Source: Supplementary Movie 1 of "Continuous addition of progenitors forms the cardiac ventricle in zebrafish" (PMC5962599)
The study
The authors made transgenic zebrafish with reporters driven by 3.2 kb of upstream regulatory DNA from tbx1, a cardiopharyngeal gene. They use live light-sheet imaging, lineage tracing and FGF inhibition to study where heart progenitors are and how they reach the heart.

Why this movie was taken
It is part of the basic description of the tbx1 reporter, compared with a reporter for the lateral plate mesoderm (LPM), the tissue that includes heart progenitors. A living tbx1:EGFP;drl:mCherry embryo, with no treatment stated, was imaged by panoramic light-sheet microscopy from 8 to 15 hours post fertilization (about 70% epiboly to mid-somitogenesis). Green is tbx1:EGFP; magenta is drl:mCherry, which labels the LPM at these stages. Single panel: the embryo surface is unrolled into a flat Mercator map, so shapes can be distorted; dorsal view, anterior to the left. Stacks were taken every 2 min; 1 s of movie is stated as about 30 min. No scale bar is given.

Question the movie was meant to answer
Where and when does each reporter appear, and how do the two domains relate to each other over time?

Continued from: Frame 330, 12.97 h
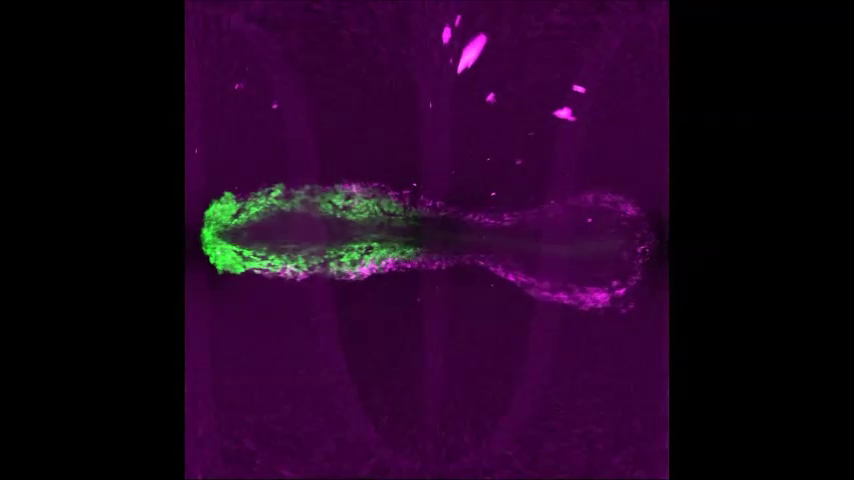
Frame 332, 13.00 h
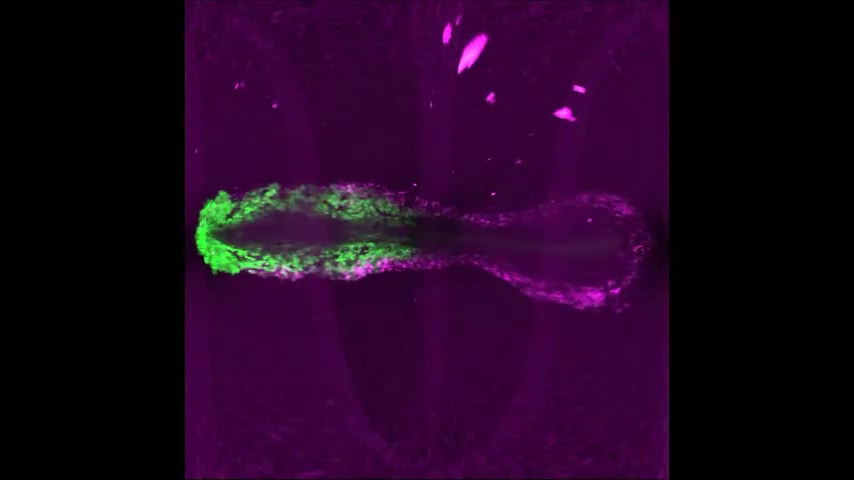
The embryo tips abruptly as a whole, by about 3.5° in a single step between stacks, and no tissue rearrangement can be separated from it in these two minutes. The tbx1:EGFP crescent, the two sheets behind it, the trunk bands and the posterior drl:mCherry arc all shift anteriorly by nearly the same amount, while the brightest isolated spots stay fixed. For a typical embryo size, the step is several times faster than prechordal plate migration measured elsewhere [PMC4339552], and axis elongation should carry the tail backward instead. A small jolt or settling of the embryo in its mount is a likely cause, though nothing here reports it.

The domains move as one and keep their relationship: strong drl outside the tbx1 sheets, pale cells at the border, and posterior LPM without evident tbx1 signal. Co-expression remains unresolved.

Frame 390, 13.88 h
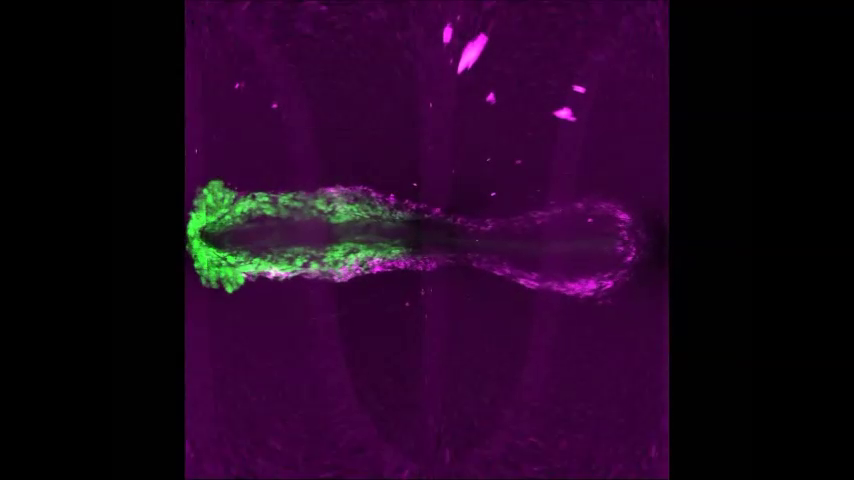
The anterior-most tbx1:EGFP population spreads sideways around the front of the head, as hatching-gland precursors of the polster do in other zebrafish embryos. The crescent widens by about a third while the sheets behind it do not. Its arms splay beyond both sheets, with knobbly, cell-scale edges. Early in the interval the crescent, sheets and tail arc still shift anteriorly together, so that forward step is whole-embryo tilt, and by about 13.2 h the crescent reaches the map's edge, where further advance would be hidden. The arms move apart while the sheets keep their spacing, which no tilt would produce. The near-continuous horseshoe I described earlier therefore probably joins two populations: a polster moving outward and sheets that stay medial.

The sheets become smoother and straighter, and the one opposite the early file draws slightly inward. A patch of pale cells along the other sheet's outer rim brightens behind the crescent arm, suggesting tbx1 and drl co-expression in anterior LPM, though stacked layers remain possible.

The drl:mCherry bands now narrow most around the tail, by roughly 15–20%, and by about 10% at the trunk, probably late LPM convergence. The posterior arc also drifts slightly anteriorly with the tilt. Posterior LPM still lacks evident tbx1 signal.

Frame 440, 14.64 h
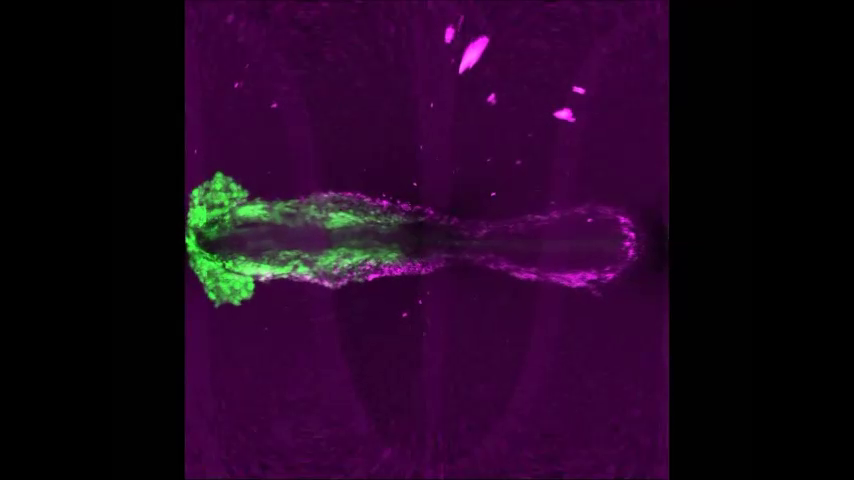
The anterior tbx1:EGFP population keeps moving outward around the head front and resolves into two lobes of rounded, cell-sized units, as dispersing polster cells forming the hatching gland would. The crescent widens steadily by about another quarter, its arms swell outward and back, and its midline bridge thins. Cells are probably leaving the midline, though some may pass beyond the map edge. A dark groove increasingly separates the lobes from streakier sheets, supporting two distinct populations.

The sheet opposite the early file moves inward while the other edges slightly outward, so a small turn of the embryo adds to a modest real narrowing of the pair. The first sheet also breaks into brighter and dimmer stretches, which could reflect cell rearrangement or deeper imaging.

On the file's flank, the pale patch behind the lobe dims, weakening my suggestion that its brightening reported co-expression; changing layer overlap could explain both. Farther back, the rim looks paler and strong drl:mCherry begins more posteriorly, so overlap remains plausible but unresolved.

The posterior drl bands narrow by nearly another fifth, at the trunk as well as the tail, while their arc barely shifts, favouring late LPM convergence over tilt. They still lack evident tbx1 signal.

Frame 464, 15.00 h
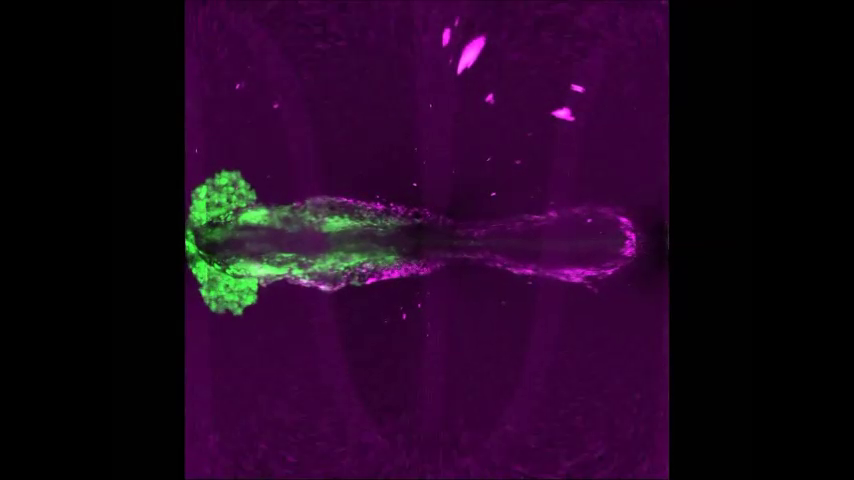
The polster cells are still dispersing away from the midline at mid-somitogenesis. The anterior tbx1:EGFP lobes spread steadily, by nearly another tenth across, and extend backward over the front of the sheets. Dark gaps open between their rounded units, especially on the flank opposite the early file, and the bridge thins further, fitting a loosening hatching-gland sheet.

The head sheets do not widen with the lobes. Instead, both shift slightly toward the file's flank, one inward and the other outward, and the lobes shift the same way, so a slight turn that swings the head end toward that flank is likelier than convergence there. It would also explain why that flank's lobe extends further.

The drl:mCherry tail outline narrows by another 6–8% in these 22 minutes and the trunk by about as much, nearly the earlier pace, so late LPM convergence probably continues. Strong drl still flanks the posterior tbx1 sheets, and a pale rim persists on the file's flank. Anterior LPM therefore plausibly shares tbx1 activity, while posterior LPM shows none evident, but this projection cannot separate co-expression from stacked endoderm.

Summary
In the zebrafish gastrula, mesendoderm converges dorsally while the axis extends, carrying lineages into place as their reporters accumulate. At 8.00 h neither reporter outlined a definite field. By 8.74 h, tbx1:EGFP marked a compact anterior midline cluster, probably prechordal plate, while separate drl:mCherry cells flanked it. Whole-embryo turning dominated the motion from about 8.5 to 8.9 h, but beneath it the drl cells were already closing on the dorsal midline from both flanks, near 2 µm/min each on a typical embryo. By 9.50 h they were gathering visibly, and by 10.25 h they formed a slender LPM band around the embryo. Later rolls and tilts, including an abrupt tilt at 13.00 h, made single flanks or the head seem to move more than they did. Weaker tbx1 cells, already scattered behind the cluster by 8.74 h, grew denser and brighter, forming two sheets by 12.01 h with strong drl along their outer edges. The tbx1 cluster became a cap, then a crescent (10.25–11.13 h), and from about 12 h spread into two lobes at the head front, as polster does when forming the hatching gland. The drl bands narrowed fastest at the trunk until 12.88 h; afterwards the trunk and tail narrowed by similar proportions.

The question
The movie answers this partly. It shows clearly where each reporter becomes visible, though reporter maturation blurs when its promoter switched on. The domains start largely separate: a midline tbx1 cluster and flanking drl cells (8.74–9.10 h). They abut anteriorly by 10.25 h and intermingle by 11.13 h. From 12.01 to 15.00 h, tbx1 sheets lie mostly medial to strong drl, with pale cells at parts of their border, while posterior LPM shows no evident tbx1 signal. Any shared territory is therefore anterior, consistent with cardiopharyngeal progenitors, but this projection cannot separate co-expression from stacked layers. Nor does it show which cells reach the heart.

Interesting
1. The brightest tbx1 reporter cells behave like polster, spreading around the head front (about 12–15 h). In the paper's later movie of the same reporters, a comparable sheet of cells lies over the yolk around the head, as a hatching gland would. The enhancer may be active in hatching-gland precursors, a probably non-cardiac lineage; prechordal plate gives rise to hatching gland in other embryos [PMC4339552]. I am fairly confident of the identity, but not that endogenous tbx1 is expressed there. Co-staining tbx1 transcripts with a hatching-gland marker such as ctslb would test both.

2. The weaker tbx1 cells begin scattered and end as sheets medial to strong drl (8.74–12.97 h). This matches sox17-marked endoderm, which overlaps drl during gastrulation and then lies medial to the drl band [PMC6710290]. Later embryos express tbx1 in both pharyngeal endoderm and mesoderm [PMC4197720], so head mesoderm may contribute, with anterior LPM at the rim. This is a moderate guess. Single-plane imaging with a sox17 reporter, or embryos lacking endoderm through sox32 loss, would show which part is mesodermal.

3. The drl bands narrow by about two-thirds at the trunk but under a third at the tail between 10.25 and 12.88 h, then by roughly a third or more at both. LPM convergence may reach the tail later. I am moderately sure, because map stretching and embryo turning distort widths. Tracking nuclei in the original three-dimensional stacks would measure true speeds.

